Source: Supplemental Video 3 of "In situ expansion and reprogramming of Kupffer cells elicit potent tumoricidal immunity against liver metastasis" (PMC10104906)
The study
The authors study Kupffer cells (KCs), the resident macrophages that sit in the liver's blood sinusoids. They image them in the livers of living, anaesthetised mice, ask how they deal with metastatic tumour cells, and test a way of editing their genes with engineered bacteria.

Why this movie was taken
It belongs to the part describing KCs and tumour cells early in liver metastasis, before any bacterial treatment. B16F10 melanoma cells carrying a green fluorescent protein (called GFP in the text, ZsGreen in the methods) are injected into the spleen and reach the liver sinusoids. Bright green: tumour cells. Red: KCs; the label is not stated for this movie (probably an antibody). The dim green background is not explained. Single panel, spinning-disk confocal intravital imaging. The printed clock, read as h:min:s, runs from 0 to about 52 min; the time since injection is not given. Scale bar 20 µm.

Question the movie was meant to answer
How do KCs and tumour cells in the liver behave towards each other over time?

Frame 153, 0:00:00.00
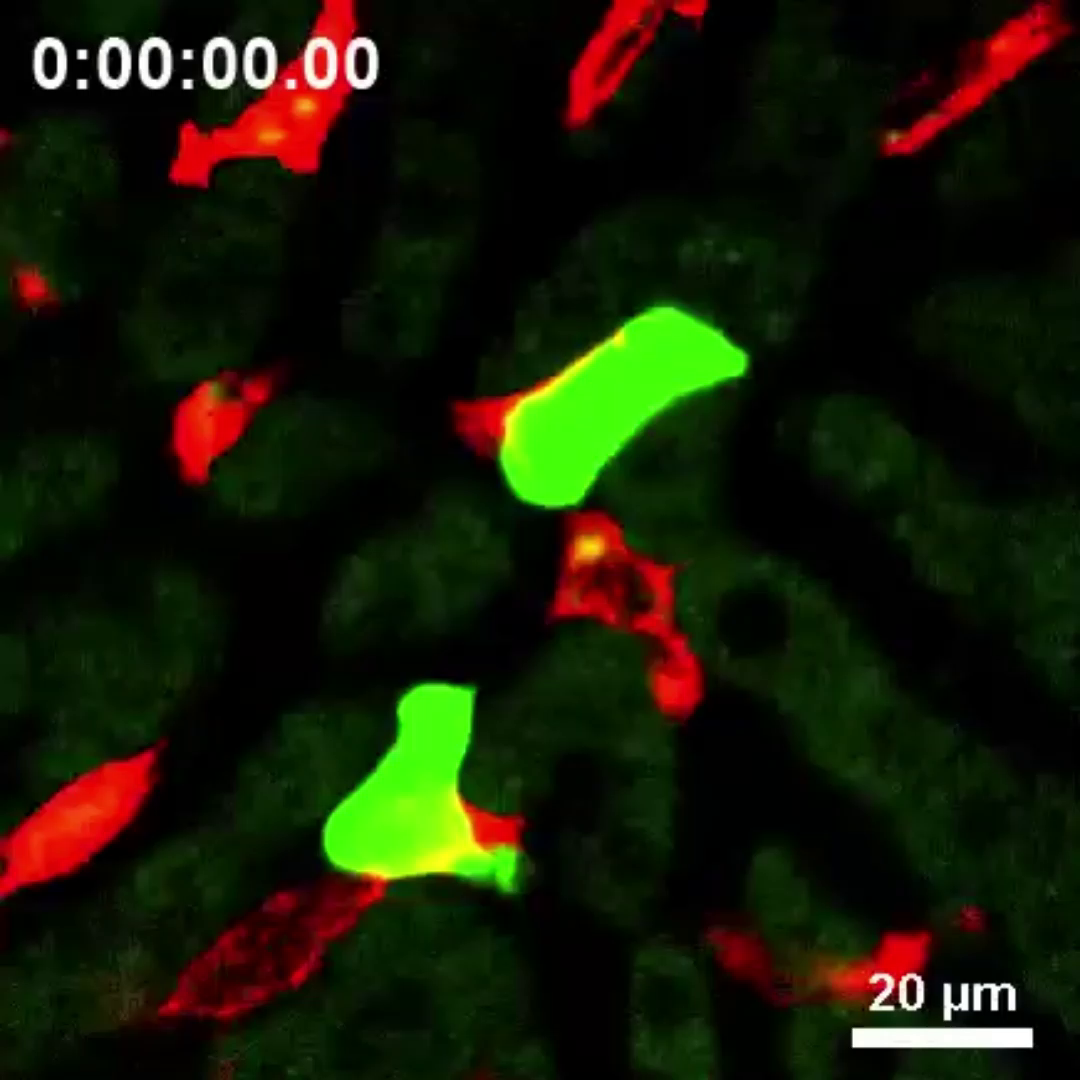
This is living liver, where portal blood percolates through sinusoids, narrow capillaries between plates of hepatocytes. The dim background probably is hepatocyte autofluorescence, which leaves the sinusoids as dark branching channels, as in other intravital liver work (PMC7527534). Kupffer cells, labelled for TIM4 according to the movie's title card, sit inside these channels, anchored to the lining and spanning the lumen with processes, and in normal liver they capture bacteria, debris and ageing blood cells from the flow. Melanoma cells injected into the spleen arrive by the portal vein and, being wider than most sinusoids, tend to lodge there. The title card puts the recording five hours after inoculation, so it starts well after the tumour cells were injected. The movie asks whether Kupffer cells then ignore, hold, nibble or engulf them.

Two melanoma cells are already arrested, their bodies moulded by the vessels: one is stretched to about 30 µm long and 11 µm wide, the other is bulky with a narrower neck, as if wedged at a branch. Both already touch Kupffer cells. One macrophage lies along the flank of the elongated cell, and TIM4 overlaps tumour signal at the base of the other, where a small, ragged tumour projection extends. Overlap could also mean cells stacked in depth. A second Kupffer cell lies just beyond the elongated cell's end, separated from it by a gap of about 1.5 µm. It contains a bright spot in both channels, possibly ingested tumour material, but more distant Kupffer cells have similar spots, so autofluorescent lysosomes are equally plausible. Both tumour cells look intact, with bright, continuous bodies.

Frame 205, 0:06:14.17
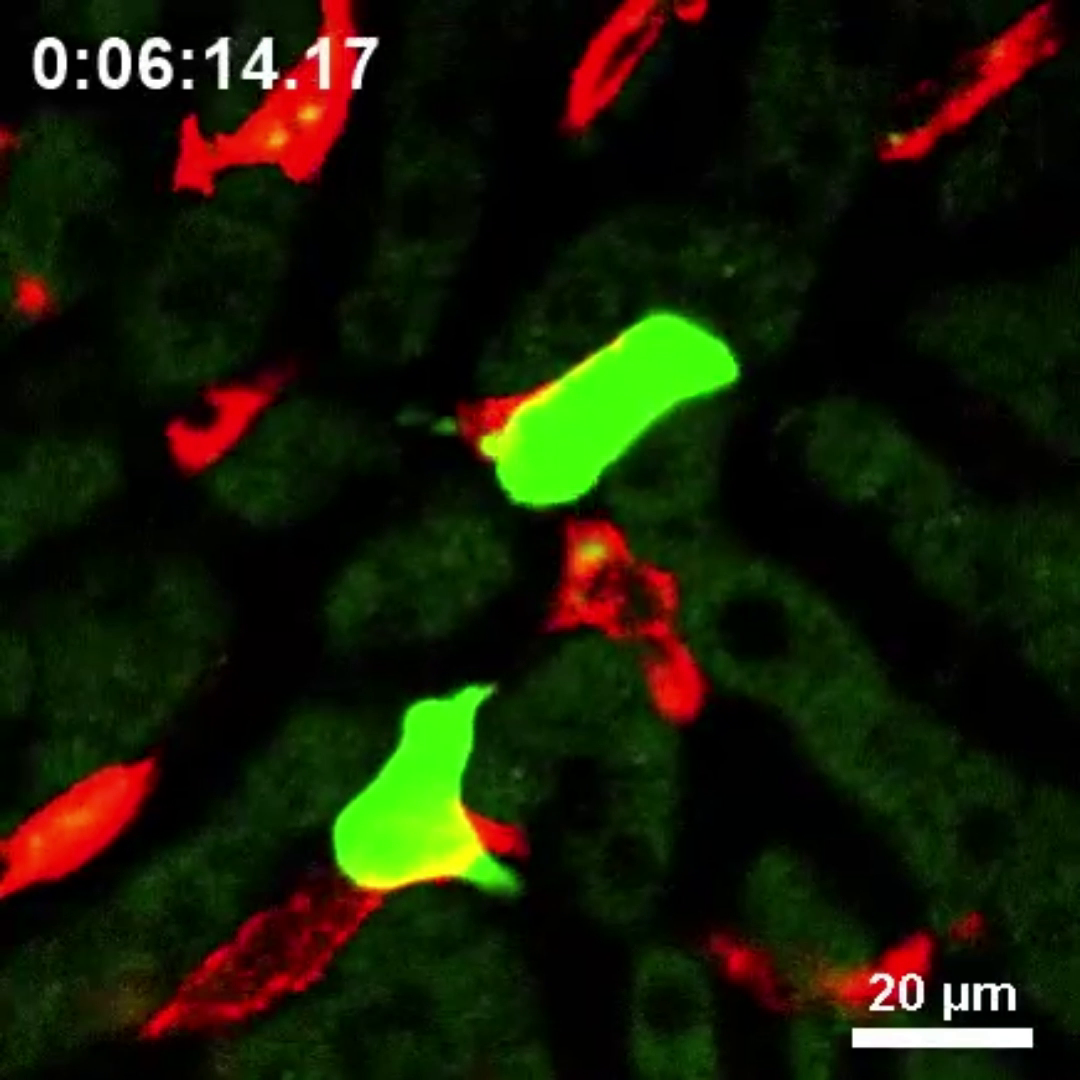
The tumour cells stay lodged but are not passive: both remodel their edges while Kupffer cells keep hold of them. From about 3 minutes the lower melanoma cell pushes a thin spike, some 3-4 µm long, from its neck into the open sinusoid. The elongated cell's end turns ragged at 3-4 minutes, reaches forward to touch the Kupffer cell just beyond at 4:44, draws back about 2 µm by 5:28, then bulges against its attached flanking macrophage. Such quick changes fit actin-driven protrusion or pressure-driven blebbing, perhaps helped by blood flow or macrophage pulling.

Faint, beaded material in the tumour channel travels along the sinusoid between two Kupffer cells. It overlaps the more distant one until about 1:45, stretches nearly 20 µm along the channel by 3:14, and gathers at the flanking macrophage by 4:44. It vanishes at 5:28 and is beside that macrophage again at 6:14. Because it starts at the far Kupffer cell and moves toward the melanoma cell, it is not a tether being drawn out of that cell. A crawling leukocyte with weak autofluorescence, or a shed tumour fragment, would fit. Mixed signal speckles the flanking macrophage while the material lies against it, but overlap would look the same. The distant Kupffer cell changes from compact to hooked around an empty hollow. Neither tumour body has been engulfed or obviously reduced.

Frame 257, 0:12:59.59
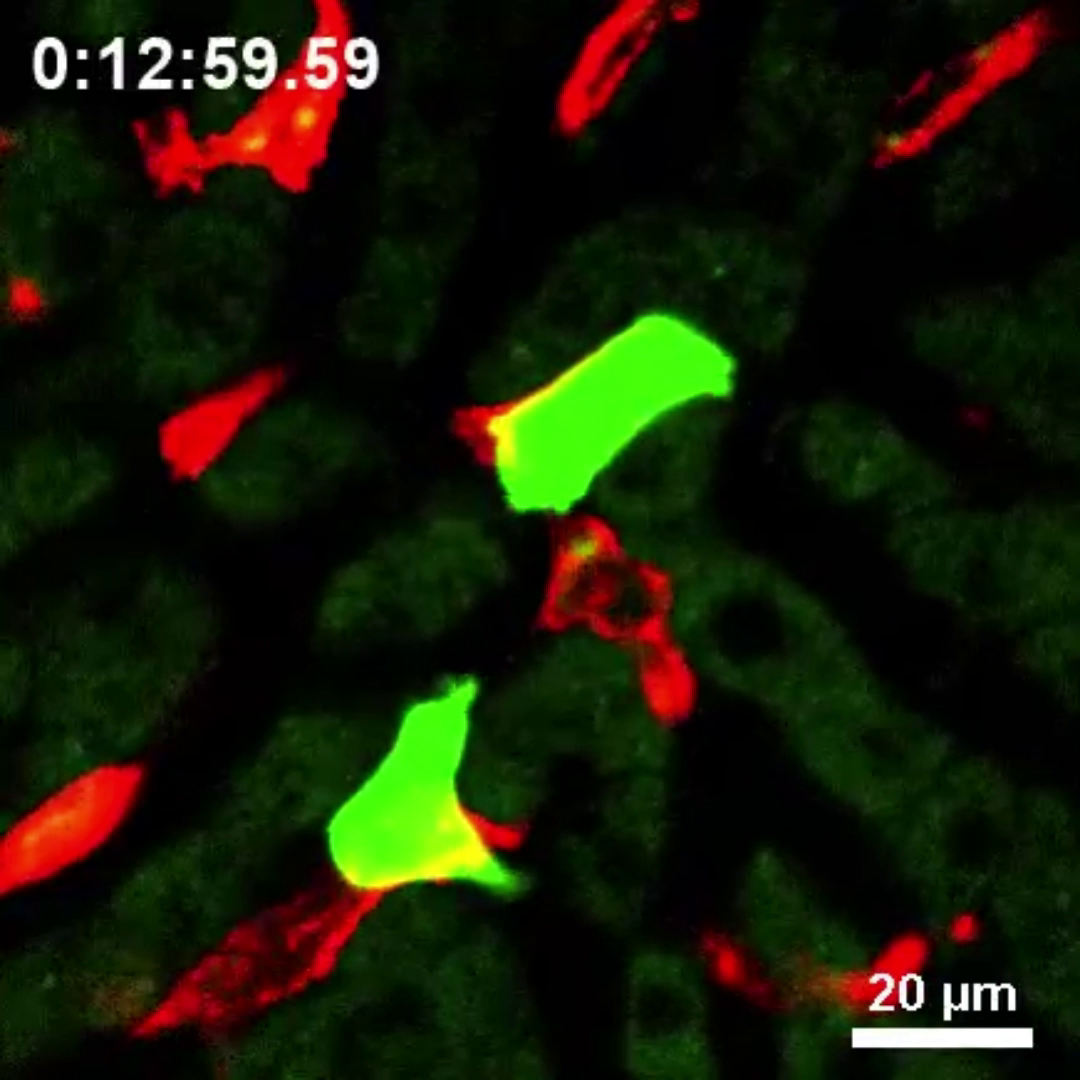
The melanoma cells probe their surroundings with short-lived protrusions while their bodies stay lodged and their flanking contacts persist. At 6:59 the elongated cell pushes a narrow foot, about 2 µm wide, onto the Kupffer cell just beyond its end. The foot broadens into a blunt lobe at 7:44, is withdrawn by 8:29, and is followed by smaller, ragged bulges that fall short of that cell. The lower cell loses its spike at 8:29 but has regrown it by 10 minutes. Extension and withdrawal within about a minute or two suit cortical actin remodelling or blebbing better than steady migration, and nothing here shows that the macrophages cause it.

The faint body in the tumour channel reverses course. It leaves the flanking macrophage, lies mid-channel at 6:59 as a patch a few micrometres long, and reaches the tip of the hooked Kupffer cell at 7:44. It is gone at 8:29, but a similar body lies against a third, more distant Kupffer cell at 9:14, then disappears. If it is one object, it covers some 8-13 µm per minute, far too slow to be free in the blood and comparable to a crawling leukocyte; crawling iNKT cells in mouse sinusoids also change direction and pass over Kupffer cells (PMC5585239). A motile tumour fragment remains possible. The hook closes into a compact body by 10 minutes with no tumour signal inside, so passage fits better than capture. Neither melanoma cell is being engulfed.

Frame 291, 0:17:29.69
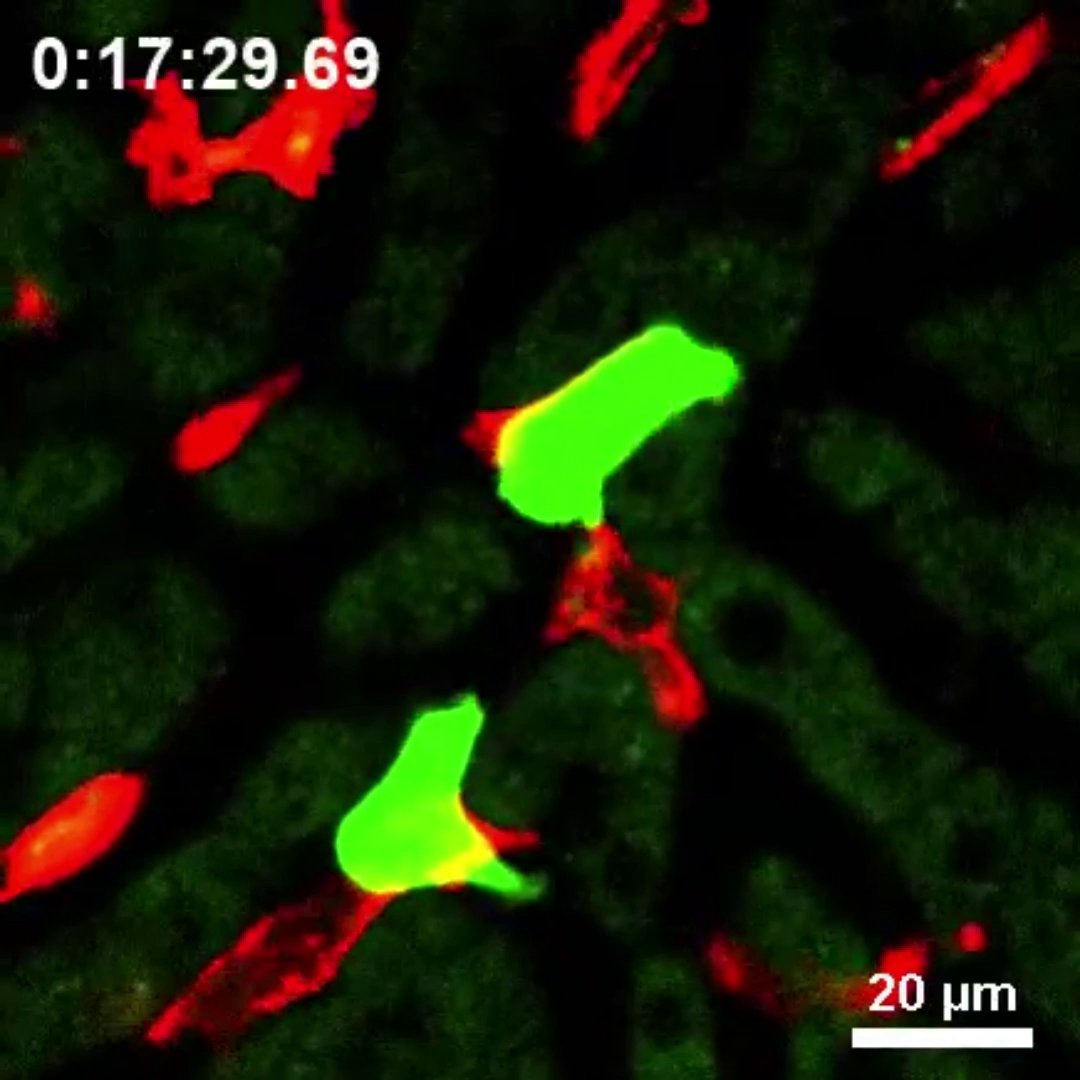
The elongated melanoma cell keeps blebbing or protruding at the end between two Kupffer cells, touching each in turn. A blunt foot about 2-3 µm wide forms at 14:29 on the side facing the Kupffer cell just beyond, merges into the rounded end, and a similar point meets that macrophage again at 17:29. At 16:00 a rounded knob, roughly 3-4 µm across, pushes over the flanking Kupffer cell and is gone by 16:45. Because the knob retracts or leaves the focal plane without leaving a detached tumour-coloured piece, it is poor evidence for nibbling. The cell's far end narrows from a broad face to a tapered lobe, so the whole body is reshaping while still lodged.

The formerly hooked Kupffer cell stays compact and shows no tumour signal, so nothing suggests that it kept the passing body. The bright spot in the Kupffer cell beyond the elongated cell dims to about half by 17:29; focus or vesicle movement could explain this. A more distant Kupffer cell without tumour contact spreads a ragged fan from one end, so Kupffer cells remodel here without a melanoma cell to hold. The lower melanoma cell remains held at its base, with little net change.

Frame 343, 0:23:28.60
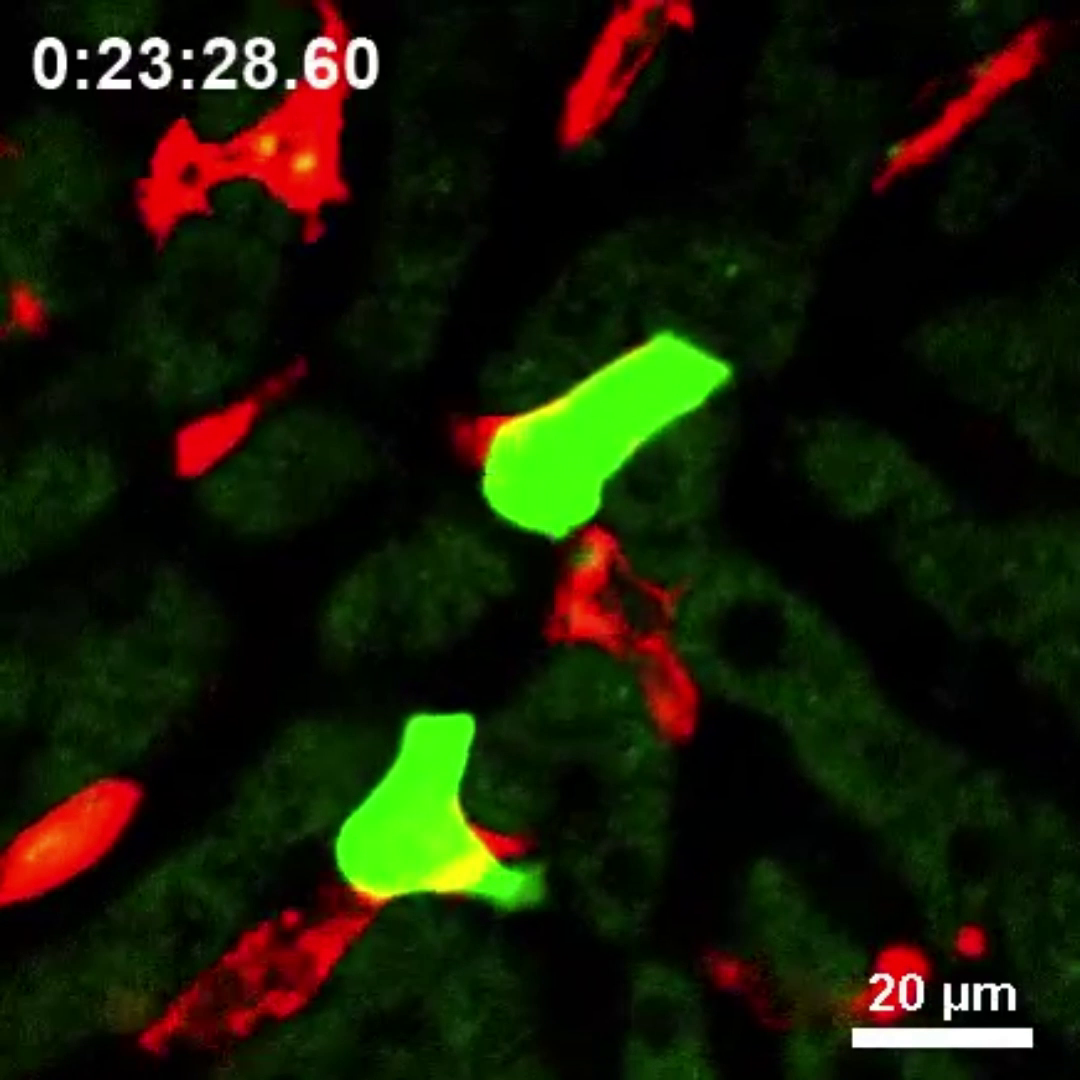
The melanoma cells keep deforming while trapped, and the Kupffer cells still show no sign of closing around them. The elongated cell's foot leaves the Kupffer cell just beyond by 18:59, touches it briefly again during a ragged phase near 20:29, then withdraws about 1 µm. Its end swells over the flanking macrophage by 21:15 and rounds into a bulb by 23:28, shifting about 2 µm. The opposite end loses its lobe and squares off, so cytoplasm is probably being redistributed by cortical contraction. The lower cell's spike has shortened to a blunt end since about 20:29, while its basal projection thickens and lengthens by about 2 µm.

A faint, granular body about 5 µm across touches the most distant Kupffer cell at 18:15, slides along its edge by 18:59, then disappears. A similar body was at the same place at 9:14, so this sinusoid is probably a path for small crawling cells or drifting tumour fragments. That Kupffer cell shows two bright spots by 22:43. It also had two before 10 minutes, and the returning one lies on its far side without visible transfer, so lysosomes moving through focus fit better than uptake.

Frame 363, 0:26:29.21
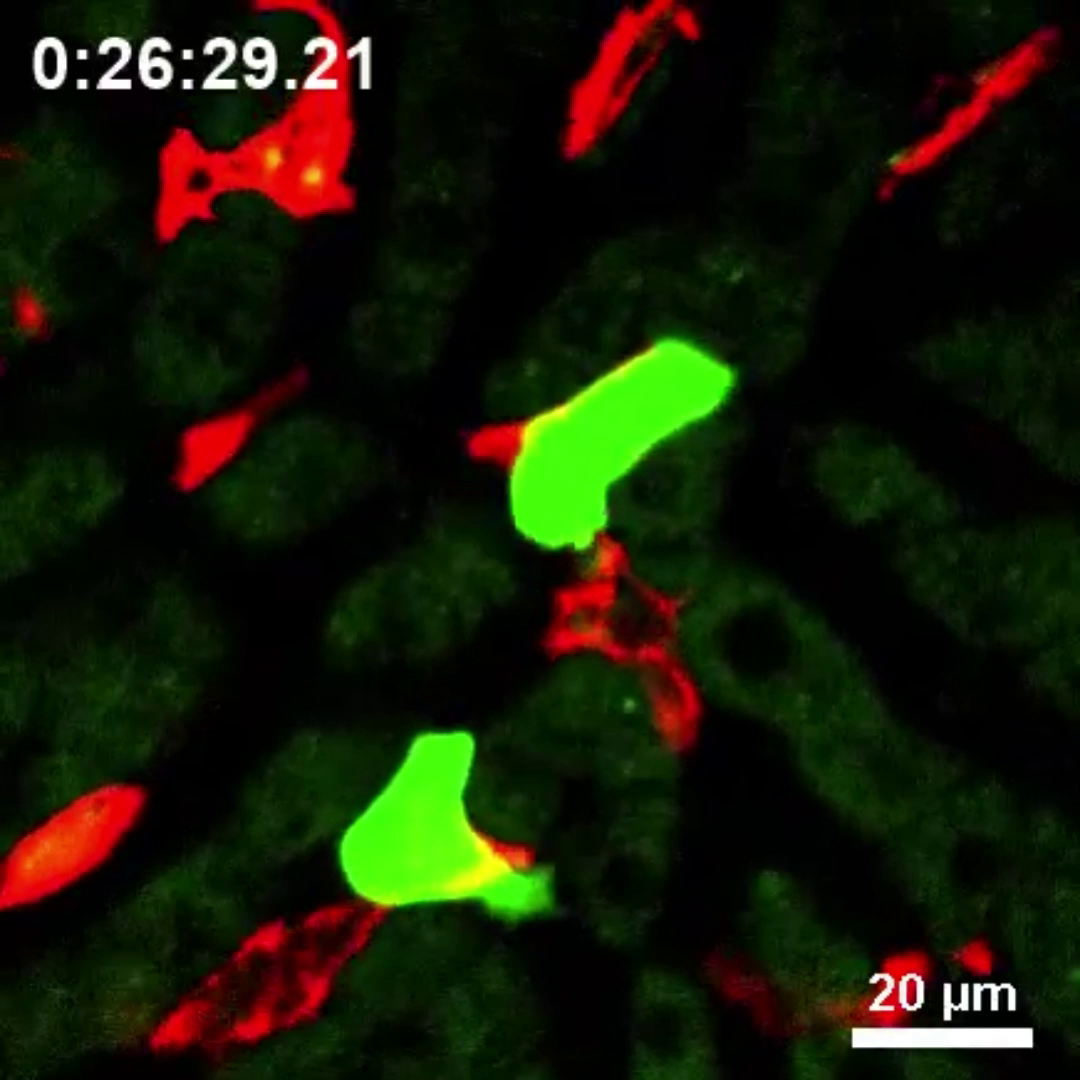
The elongated melanoma cell draws back the bulb it had swollen over the flanking Kupffer cell, so this was another reversible bulge rather than a step in migration or engulfment. Its end first puts out a small nub at 24:59, flattens by 25:44, then narrows by about 2 µm by 26:29, uncovering more of the flanking macrophage while small, ragged knobs come within a micrometre of the Kupffer cell just beyond. Cortical contraction on one side with weak spots bulging elsewhere would explain this. No tumour-coloured piece stays with the uncovered macrophage, so I see no sign of nibbling.

The Kupffer cell just beyond is actively remodelling too: it extends a short side process at 24:14-24:59, and its body thins into strands by 26:29. The dark hollow these strands surround is not new. It was already within the cell at the start and had enlarged by about 11 minutes, so a brief macropinocytic cup is unlikely; a vacuole, the nucleus excluded by a surface label, or a gap between processes would fit. A second, smaller gap opens beside it at 26:29. The hollow's interior is no brighter than the hepatocytes around it, so cargo is not shown. The lower melanoma cell's basal projection becomes broader and blunter, but its Kupffer cell contact and bright body persist.

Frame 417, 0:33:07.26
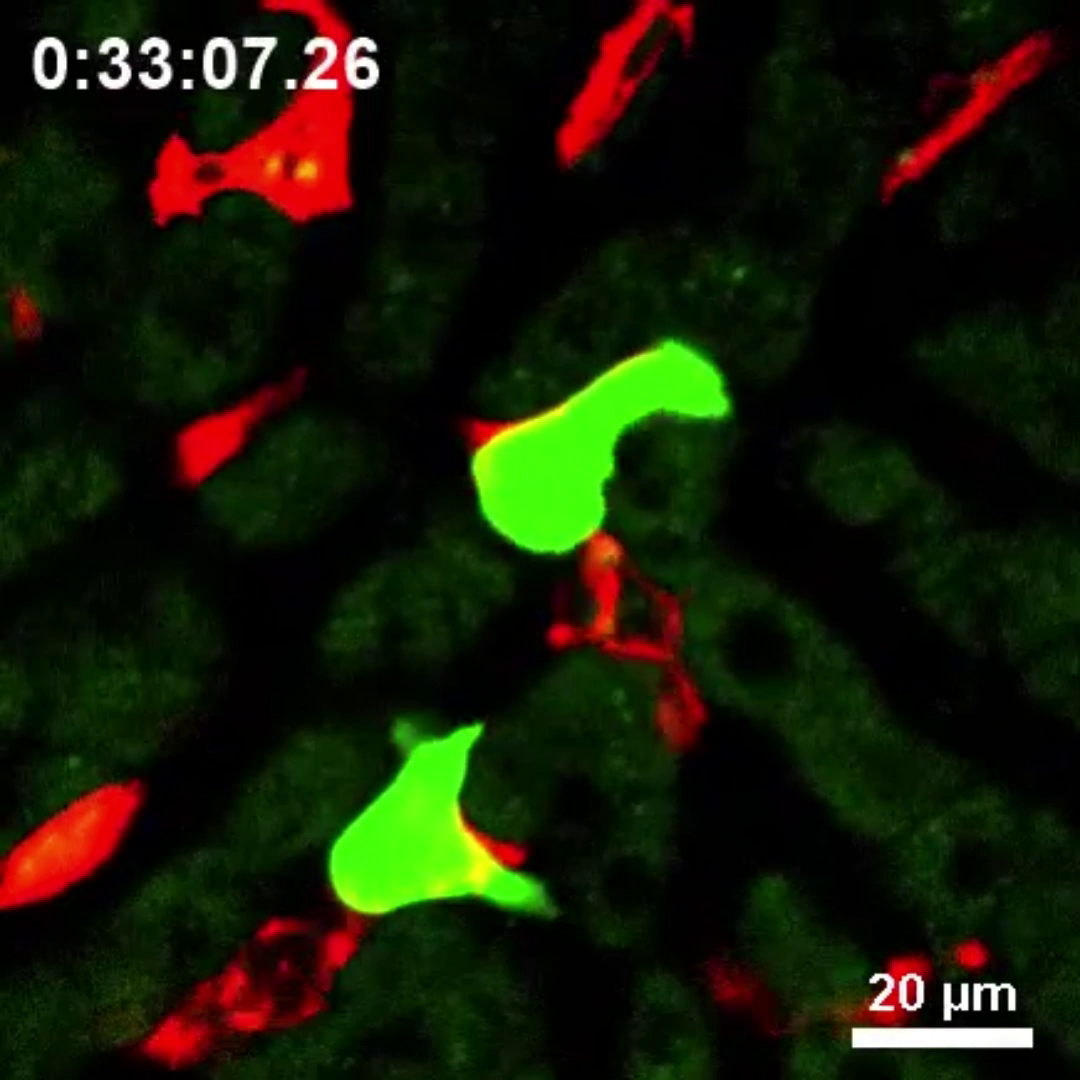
The elongated melanoma cell and the Kupffer cell just beyond it settle into lasting contact. Until now they had only touched for a minute or so at a time, but from 27:13 their edges meet in nearly every view. The tumour cell's end is shifting volume this way: it advances about 4 µm over the flanking macrophage and is broad by 33:07, while the middle narrows and the far end bends around a hepatocyte. Contraction behind and expansion ahead could begin a crawl or squeeze along the sinusoid, but the far end has not yet followed.

On the flank, the tumour cell's waist pulls away at 27:13-27:59 and leaves the Kupffer cell as a thin strand across a dark gap, which refills by 28:37. The strand shows that this macrophage reaches far along the tumour cell, and that the contact can part and re-form without leaving a tumour piece behind.

The Kupffer cell just beyond keeps its dark hollow and thins further into strands. Mixed signal in its rounded tip is clearer from about 30 minutes. Because a spot has been there since the start, before the tumour cell touched, this is weak evidence for new nibbling; some of it is overlap at the contact.

The lower melanoma cell regrows its spike by 29:22, and from about 32 minutes a fainter second projection appears beside it, suggesting renewed probing of the lumen.

